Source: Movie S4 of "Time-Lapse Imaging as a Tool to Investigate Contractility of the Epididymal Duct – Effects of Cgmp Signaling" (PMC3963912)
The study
The authors isolate short pieces of the epididymal duct, the tube in which sperm mature, from adult Wistar rats. They film them ex vivo to study the activity of the smooth muscle layer around the duct and how drugs acting on cGMP signalling affect it.

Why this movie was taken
It follows one duct segment from the caput region through successive drug additions. Printed labels name the stages: spontaneous (no drug), then sildenafil (blocks cGMP breakdown by PDE5; 5 µM in the methods), SNP (a nitric oxide donor that stimulates cGMP production; 100 µM) and noradrenaline, each added to those before. Single panel, transmitted light, no fluorescent marker; the duct walls and the contents between them are visible. Kept at 34°C. Recorded at 1 frame/s; the file has 200 frames and the printed clock (min:s) runs from 00:00 to 19:54, so about 6 s per frame if evenly spaced. No scale bar in the frames.

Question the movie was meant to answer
How do the duct wall and the contents of the duct behave over time, and does either change when each substance is added?

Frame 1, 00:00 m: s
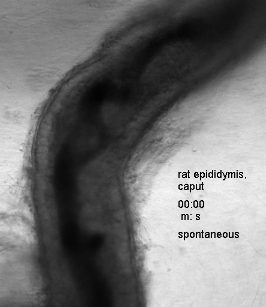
This is a piece of caput epididymal duct, the single coiled tube where sperm arriving from the testis begin to mature. Tall columnar epithelium lines the lumen; it is probably the paler, faintly cross-striped band inside the outer wall. The thin lines bounding it fit the basal lamina and the slim smooth muscle coat, with shreds of connective tissue outside. The darkest material should be packed sperm and secretions, which block transmitted light. It runs as an uneven, branched strand around paler pockets that may be sperm-poor fluid or epithelium seen through the wall.

Sperm here are not yet capable of progressive swimming, so the duct must move them. In other work, caput muscle contracts spontaneously and rhythmically, shifting the contents to and fro with slow net transport. cGMP, acting through protein kinase G, generally lowers muscle calcium and calcium sensitivity. Sildenafil preserves cGMP and SNP raises its production, so both should quieten contractions; noradrenaline, mainly through α1-adrenoceptors, should drive contraction and test whether the muscle can still respond.

At this drug-free start, the duct is open and filled, with no tight constriction in view. One frame cannot show whether the muscle is between contractions or mid-cycle; the shape of the contents is the baseline for judging that.

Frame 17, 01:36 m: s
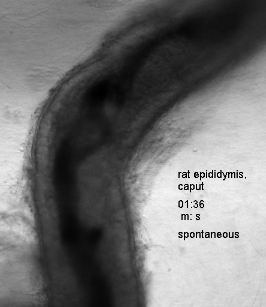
The drug-free muscle coat contracts and relaxes repeatedly, so the duct was probably resting between contractions at 00:00. At 00:48 the bend narrows by about 5% as its outer wall moves in, and the dense sperm mass there is drawn along the upper limb into a straighter strand; both have largely returned by 00:54. A weaker version comes at 00:36 and a stronger one at 01:30, when the mass is pulled about a quarter of a duct width up the limb and recoils by 01:36. Each visible cycle fits within about 12 s. The real rhythm is probably faster: a companion caput segment filmed every second beats about every 6–7 s, so most beats could fall between samples here.

Probably calcium entry activates myosin in the thin muscle layer, squeezing the lumen; the contents then flow back as the muscle relaxes and the wall recoils. The lower strand shifts by only about a tenth of a duct width, so displacement is strongest around the bend and there is no clear net transport. The return is not exact: sperm-rich material now crowds the pale pocket at the bend, which has shrunk. This favours luminal material there over fixed epithelium and suggests that contraction stirs the contents.

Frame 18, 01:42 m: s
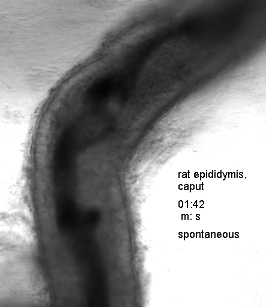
The lower limb now takes part: its sperm column moves toward the bend within about 6 s, still without drug. The dense clump and its hooked side branch advance together by about a fifth of the duct's width, shortening the pale pocket between them and the bend. The strand at the bend shifts less, and the upper limb barely moves, so the contents are being crowded together along the lumen rather than carried evenly through it.

Near the lower end the two walls draw slightly closer and the sperm strand behind the clump straightens and thins. This fits circular muscle contracting there, or just out of view, and pushing viscous contents ahead of it; one step cannot show whether the contraction itself travels. Displacement is therefore not always strongest at the bend, as the earlier cycle suggested. The overall brightening also affects the bath, so it does not indicate thinning contents.

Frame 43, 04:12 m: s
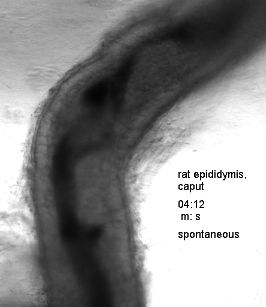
The duct keeps contracting without drug, and squeezes at different sites send its contents in opposite directions before they spring back. The hooked branch has slid away from the bend again by 01:48. At 02:12 the lower end narrows by about 5% and the branch jumps nearly a third of a duct width toward the bend, returning by 02:18; a smaller copy follows at 02:48. From 03:18 to 03:54 the walls around the bend instead move in at every second sample, about 12 s apart. The strongest, at 03:54, narrows the bend by 5–6% and drives the branch about two-fifths of a duct width down the lower limb, and it is back by 04:00. Opposite pushes from two sites support circular muscle acting locally, and the true rhythm could be faster than this sampling shows.

The bend changes more slowly and does not reset: the dense sperm mass there rounds up and separates from the upper strand, leaving a tapered spur, while the small bright gap beside it fades. Repeated cycles, probably paced by calcium entry into the muscle, therefore seem to shear and mix viscous contents, while the bend mass and branch show little net transport. This is the baseline for sildenafil.

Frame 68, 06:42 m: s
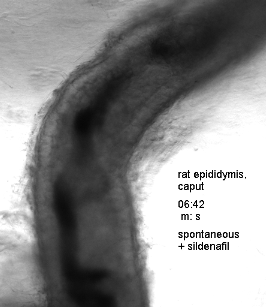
Sildenafil has not stilled this segment within its first minute, and the strokes grow, but a strong one precedes the label. After a quiet minute and a half with only small wobbles, at 05:48 the bend clump and the hooked branch are pushed about a quarter of a duct width down the lower limb; they are back at 05:54, when the sildenafil label appears. Three further pushes follow at 06:18, 06:30 and 06:42, each undone within 6 s except the last, whose return is not yet visible. They increase in size: at 06:42 the clump moves about a third and the branch nearly half of a duct width, the largest shift so far. The lower pale pocket travels with the dense sperm around it, which supports sperm-poor luminal material rather than fixed epithelium.

At 05:48 and 06:42 the bend narrows by about 5% while the lower limb widens slightly, so muscle at or above the bend is probably squeezing contents into a yielding lower limb. The end of the upper-limb sperm strand has also crept toward the bend, a first hint of net movement. Because the change begins before the label, and adding drug may disturb the duct, it cannot yet be credited to preserved cGMP.

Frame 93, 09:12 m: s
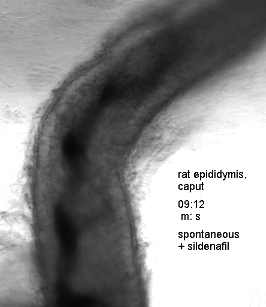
Under sildenafil the caput segment is still contracting and relaxing, but strong strokes now stand further apart. The shift at 06:42 reverses within 6 s. After a small push at 07:06 there is a quiet stretch until 08:00, when the bend and lower limb narrow together by about 3–5% and contents slide a third of a duct width down the lower limb, returning by 08:06. Another push comes at 08:12, a strong one at 08:42 with return by 08:48, and at 09:12 the bend clump travels half a duct width within 6 s, with the upper sperm mass following.

At 09:12 the bend narrows by about 5% while the lower limb widens slightly, so circular muscle there and above is probably pushing viscous contents into a limb that yields. Wider spacing is what preserved cGMP should do, since sildenafil lowers contraction frequency in organ-bath segments (PMC3363242), though coarse sampling leaves the rhythm uncertain. Between strokes the duct is hardly wider than before, so lasting dilation is not evident.

Returns are not exact: by 09:06 the hooked branch rests nearly half a duct width further down the lower limb than at 06:48. Shuttling is therefore accompanied by slow net transport.

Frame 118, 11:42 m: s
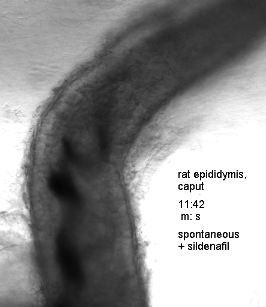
The segment is cycling under sildenafil in a regular, repeated pattern rather than making one long stroke. The 09:12 push has reversed by 09:18, and further large pushes follow at 09:30, 10:12, 10:54, 11:18 and 11:42. All but the last are seen to return within about 6–12 s; at 11:42 the bend clump has just moved about two-thirds of a duct width, the largest displacement so far. From 10:54 the big pushes come about 24 s apart.

Each push at 10:54 and 11:18 first widens the lower limb by about 3%; 6 s later that limb is narrower than at rest, and it then eases outward until the next push. This order fits a contraction wave travelling down from the upper limb: contents distend the stretch ahead, then its own circular muscle closes. The long outward phase fits a slowed rhythm, as expected with preserved cGMP, although sampling at 6 s could make a faster beat look slow.

Net transport continues: between strokes the bend clump rests about a third of a duct width further down by 11:36, and the lowest dark mass has mostly left view. Sperm-rich material from the upper limb follows and, by 10:54, has folded into a U-shaped band, probably because flow is faster in mid-lumen than beside the walls.

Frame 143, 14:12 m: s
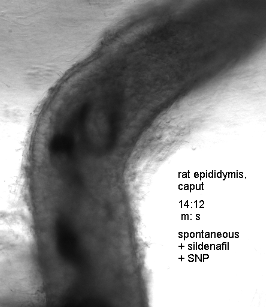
The caput segment keeps beating through the change from sildenafil to sildenafil plus SNP. The 11:42 stroke is undone by 11:48, a further cycle comes at 12:06–12:12, and at 12:36 the bend clump is driven about three-quarters of a duct width down the lower limb, the largest stroke so far, then is back by 12:42. Smaller movement at 12:54–13:00 completes a run of visible contractions about 24 s apart. The bend narrows by 5–7% at the peaks while the lower limb widens, so contents are squeezed from one stretch into the next.

The SNP label appears at 13:06, yet at 13:18 the clump again moves about half a duct width and the bend narrows by about 7%. Another push follows at 13:36, and at 14:00 the lower sperm mass slides more than half a duct width and returns within 6 s. Nitric oxide raising cGMP, with PDE5 blocked, has therefore not stopped the muscle in its first minute.

The clump now rests about a fifth of a duct width further down than at 11:48, so slow net transport persists. The U-shaped band survives each reversal and narrows into an almost closed loop around a paler core, probably because viscous contents keep the folds made by earlier flow.

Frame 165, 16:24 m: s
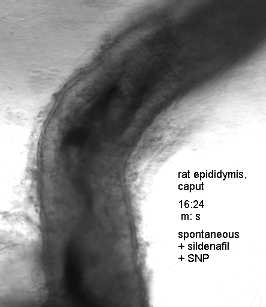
With sildenafil and SNP both present, the muscle coat contracts at a steady beat rather than relaxing. The outer wall moves in at 14:18, 14:36, 14:54, 15:12, 15:36, 15:54 and 16:12, mostly 18 s apart, and eases out between. At 14:54 and 15:12 the lower limb narrows and the lower sperm mass slides more than half a duct width away from the bend, while the bend clump follows much less; both are nearly back by 15:06 and 15:42 respectively.

At 15:36 and again at 16:24 the site of squeezing moves to the bend. At 16:24 its outer wall moves inward by about 6% of the duct width while the inner wall hardly moves, so the duct narrows. The loop of sperm collapses and is drawn toward the upper limb as the lower mass moves the opposite way, so circular muscle around the bend is probably squeezing contents in both directions. After 15:36 the bend clump rests about a sixth of a duct width back toward the upper limb, so net movement has briefly reversed.

Raised cGMP may slow the rhythm, but evidently does not abolish force here. The beat is resolved only to 6 s, so its true rate is uncertain.

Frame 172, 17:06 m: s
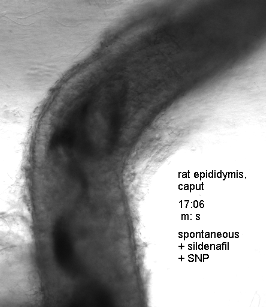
The muscle coat relaxes after the squeeze at 16:24 and soon drives a larger stroke, with sildenafil and SNP still present. By 16:30 the collapsed sperm loop has reopened around its pale core and the lower mass has slid back toward the bend. At 16:42 the bend narrows again by about 5%, and the bend clump with its loop is pushed about half a duct width down the lower limb, with the lower mass moving further ahead; all are back by 16:48. The loop travels and recovers intact, which suggests thick, cohesive contents that are displaced together more than mixed.

At 17:00 a weaker contraction moves the bend clump about a fifth of a duct width and the lower mass somewhat more; both have largely returned by 17:06. The visible contractions at 16:24, 16:42 and 17:00 are thus again about 18 s apart, and each stroke fits within roughly 12 s. Muscle at and above the bend probably supplies the push. High cGMP, if present as expected, may be lengthening the pause between contractions without making each one slow.

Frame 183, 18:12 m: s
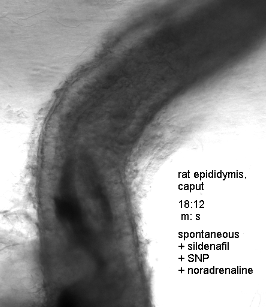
Even before noradrenaline, the muscle drives another strong, brief stroke despite sildenafil and SNP. Between 17:24 and 17:30 the bend clump and its loop move nearly half a duct width down the lower limb, and they are back by 17:36. A smaller shift follows at 17:48, and at 17:54 the lower mass slides nearly half a duct width away from the bend as the wall moves in, then is largely back by 18:00. The raised cGMP expected here therefore does not prevent fast contractions.

By 18:12, with noradrenaline newly labelled, the clump has moved about three-quarters of a duct width down the lower limb, and the loop is stretched and narrowed. The outer wall at the bend moves inward by about 6–10% of the duct width, while the inner wall barely follows, so circular muscle is probably squeezing the bend as well as pushing from above. α1-adrenoceptors could be raising muscle calcium, but a similar narrowing occurred at 16:24 without noradrenaline, and adding the drug may disturb the duct. Whether this contraction holds or relaxes will help separate these explanations.

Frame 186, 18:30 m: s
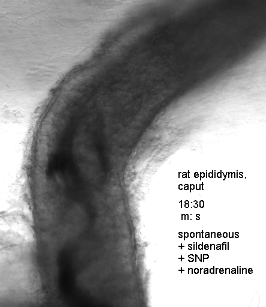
With noradrenaline present, the muscle coat does not hold the 18:12 contraction but relaxes and contracts again in quick succession. By 18:18 the bend clump has sprung back about half a duct width toward the upper limb. By 18:24 it has been driven about a third of a duct width down again, and by 18:30 most of that is undone. The outer wall moves inward with the second stroke and outward with each return, so the circular muscle is probably relaxing fully enough for the duct to refill. The inner wall shifts slightly the same way, so true narrowing is only part of the wall movement.

Two strong strokes about 12 s apart are closer together than those just before, which favours α1-adrenoceptor drive over a single disturbance. Noradrenaline probably raises the rate of calcium-triggered contractions despite high cGMP, but 6 s sampling may hide an even faster rhythm. The sperm loop stretches and reopens largely intact, so contents still shuttle.

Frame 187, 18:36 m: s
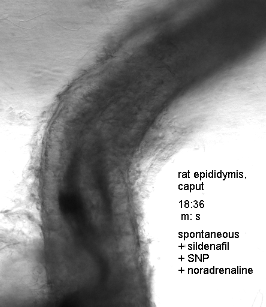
The muscle coat contracts again with noradrenaline present, the third strong stroke in 24 s after those at 18:12 and 18:24. The bend clump travels about two-fifths of a duct width down the lower limb within 6 s, while the strand below it moves somewhat further and the lower mass largely leaves view. This repetition strengthens the case for sustained α1-adrenoceptor drive over a disturbance from adding the drug. The 12 s spacing equals alternate sampled frames, so the real rhythm could be faster.

The outer wall at the bend moves inward by about a tenth of the duct width and the inner wall there by much less, so the bend truly narrows, by roughly 6%, about as much as in the two previous strokes. Just below the bend both walls swing the same way, so that part of the segment mainly moves sideways. The sperm loop becomes slimmer, as expected if circular muscle reduces the circumference. Muscle at and above the bend probably supplies much of the push. The return is not yet visible.

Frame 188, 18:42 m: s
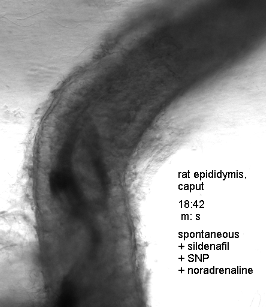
The muscle coat relaxes from the third noradrenaline-stage stroke within 6 s, so the drug has still not produced a sustained contraction here. The bend clump moves back toward the upper limb by about a quarter of a duct width, the strand below it retreats too, and the lower mass re-enters view. The sperm loop reopens around a broader pale core, which fits the lumen refilling as pressure from above falls.

The clump recovers only a little over half of its last displacement, and lies about a fifth of a duct width further down the lower limb than at 18:30. Noradrenaline may be leaving some residual tone or the stroke may have carried contents forward, but the duct may equally be still relaxing, or already starting its next stroke between samples.

The bend widens by about 4–6% as its outer wall swings out, though it is not yet as wide as at 18:30, while just below the bend both walls mainly shift back sideways. Incomplete relaxation at the bend therefore remains possible.

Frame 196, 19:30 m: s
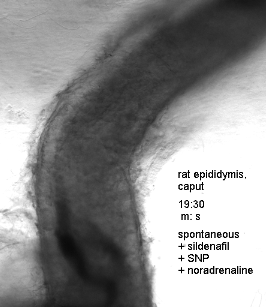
The muscle coat keeps cycling about every 12 s with noradrenaline present, but stroke size varies. At 18:48, 19:00 and 19:12 the inner wall of the lower limb swings outward at alternate samples. The bend clump creeps about a fifth of a duct width down by 19:00 and is back by 19:06, is pushed nearly a third at 19:12 and is back by 19:18. After a small shift at 19:24 it travels roughly three-fifths of a duct width within 6 s, and the lower mass leaves view.

At 19:30 the bend narrows by about 5% while the lower limb widens by a similar amount. Muscle at and above the bend is therefore probably pushing contents into a yielding limb. The loop tilts and its upper closure fades, suggesting strong shear.

Returns to about the 18:42 level make incomplete relaxation at that moment less likely. This resting level is about two-fifths of a duct width below that before noradrenaline, so the early strokes probably carried contents forward. α1-adrenoceptor drive apparently sustains phasic contraction, though similar strokes preceded noradrenaline. The latest return is not yet visible.

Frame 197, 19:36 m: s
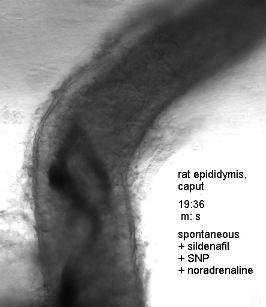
The muscle coat relaxes from the strongest noradrenaline-stage stroke within 6 s, and the contents recoil completely. The bend clump travels about two-thirds of a duct width back toward the upper limb, slightly more than the push at 19:30 carried it, and the dark lower mass re-enters view. This full return argues against residual tone holding the contents down the lower limb, and against net transport by that stroke.

The outer wall at the bend swings outward, while the inner wall of the lower limb moves inward more than its partner shifts, so that limb narrows slightly. Having yielded to the push, it is probably recoiling elastically and driving contents back as pressure above falls; active contraction there could look the same.

The sperm loop regains its pointed upper closure and pale core, so its fading at 19:30 reflected reversible stretching or tilting rather than rupture. Noradrenaline still accompanies phasic shuttling, not sustained constriction.

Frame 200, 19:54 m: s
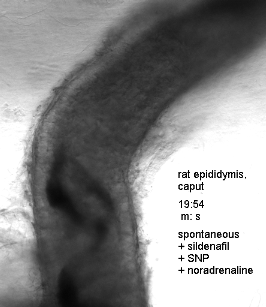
The muscle coat drives one more strong stroke with noradrenaline present, and the recording ends before its contents have fully returned. By 19:42 the bend clump has moved over half a duct width down the lower limb. Sperm-rich material follows into the upper limb, and the lower limb again widens slightly. By 19:48 the outer wall at the bend moves inward, the epithelial band thickens and the sperm loop lengthens and slims, while the clump is already retreating. Circular muscle there is probably contracting just after the push from above, helping send contents back, which supports more than elastic recoil.

By 19:54 the outer wall relaxes outward and the loop broadens. The lower mass is almost back, but the clump stays about a sixth of a duct width short, so the strand between them is kinked and crowded: viscous contents are folded as they shuttle.

The caput duct thus stays phasically active at every stage. Strong strokes seem more frequent with noradrenaline, but one segment and 6 s sampling cannot establish a drug effect.

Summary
The epididymal duct's thin muscle coat squeezes a viscous column of sperm and secretion, which flows back as the muscle relaxes and the wall recoils. Without drug, this caput segment contracted repeatedly (00:48, 01:30, 02:12, 03:18–03:54, 05:48), usually with small displacements but up to about two-fifths of a duct width, toward or away from the upper limb depending on the site squeezed. After sildenafil (label 05:54), visible contractions settled by about 10:00 into a regular 18–24 s pattern with strokes up to about three-quarters of a width (12:36), each reversing. After SNP (13:06) the beat continued, mostly at 18 s, with strong strokes (13:18, 16:42) and bend narrowing (15:36, 16:24). With noradrenaline (18:12), contractions appeared every 12 s or so and reversed quickly, with no sustained constriction.

Individual strokes mostly cancelled, but small incomplete returns added up to net transport down the lower limb. The bend clump's resting place hardly changed before sildenafil, moved about half a duct width during it, little under SNP, and about two-fifths of a width in noradrenaline's first minute. The lower masses left view and diffuse material replaced the upper strands. Muscle calcium, cGMP and tone were not measured.

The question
The movie answers this partly. It clearly shows phasic activity at every stage: the wall narrows locally by about 5–10% while contents move much further. Sildenafil did not stop the segment; strokes became larger and the visible rhythm regular and more widely spaced, consistent with the lower contraction frequency reported after cGMP elevation (PMC3363242, PMC3765674). The resting duct widened by no more than 1–2%. SNP produced no lasting quiet. Noradrenaline accompanied the clearest change, frequent strong strokes (18:12, 18:24, 18:36, 19:12, 19:30, 19:42), although strong strokes preceded it. This segment contrasts with the authors' companion caput movie, where movement nearly ceased with sildenafil and SNP and returned with noradrenaline, so segments differ. Drug effects remain unproven here: one segment, cumulative additions, no time-matched control, a stroke just before the sildenafil label, and 6 s sampling. Another caput segment filmed every second beats about every 6–7 s, a rate that 6 s sampling would disguise.

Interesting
1. The contents ratchet: the clump rests about one duct width further down late than early (05:54, 13:30, 19:36), with a brief reversal at 15:36. Confidence in the movement is good, in its cause moderate; cut ends or handling could also cause drift. Track the contents at full frame rate in segments of known orientation, with and without a contraction blocker.

2. The sperm strand folds into a U by 10:54 and then a loop that survives repeated stretching (16:24–16:30, 16:42–16:48, 19:30–19:36). This suggests cohesive, perhaps viscoelastic contents that resist mixing. Persistence is well supported; the mechanism is a guess. Inject tracer beads and measure the rheology of caput fluid.

3. A push from above often widens the lower limb first, and 6 s later that limb narrows (10:54–11:00, 11:18–11:24, 11:42–11:48), as in a wave travelling down the duct, perhaps aided by stretch. The order is repeatable, but aliasing and elastic recoil leave confidence moderate: a companion movie at 7 frames/s shows a wave crossing the view in about 4 s. Track both walls at several sites at that speed with calcium imaging, and inflate one site under a calcium-channel or stretch-channel blocker.

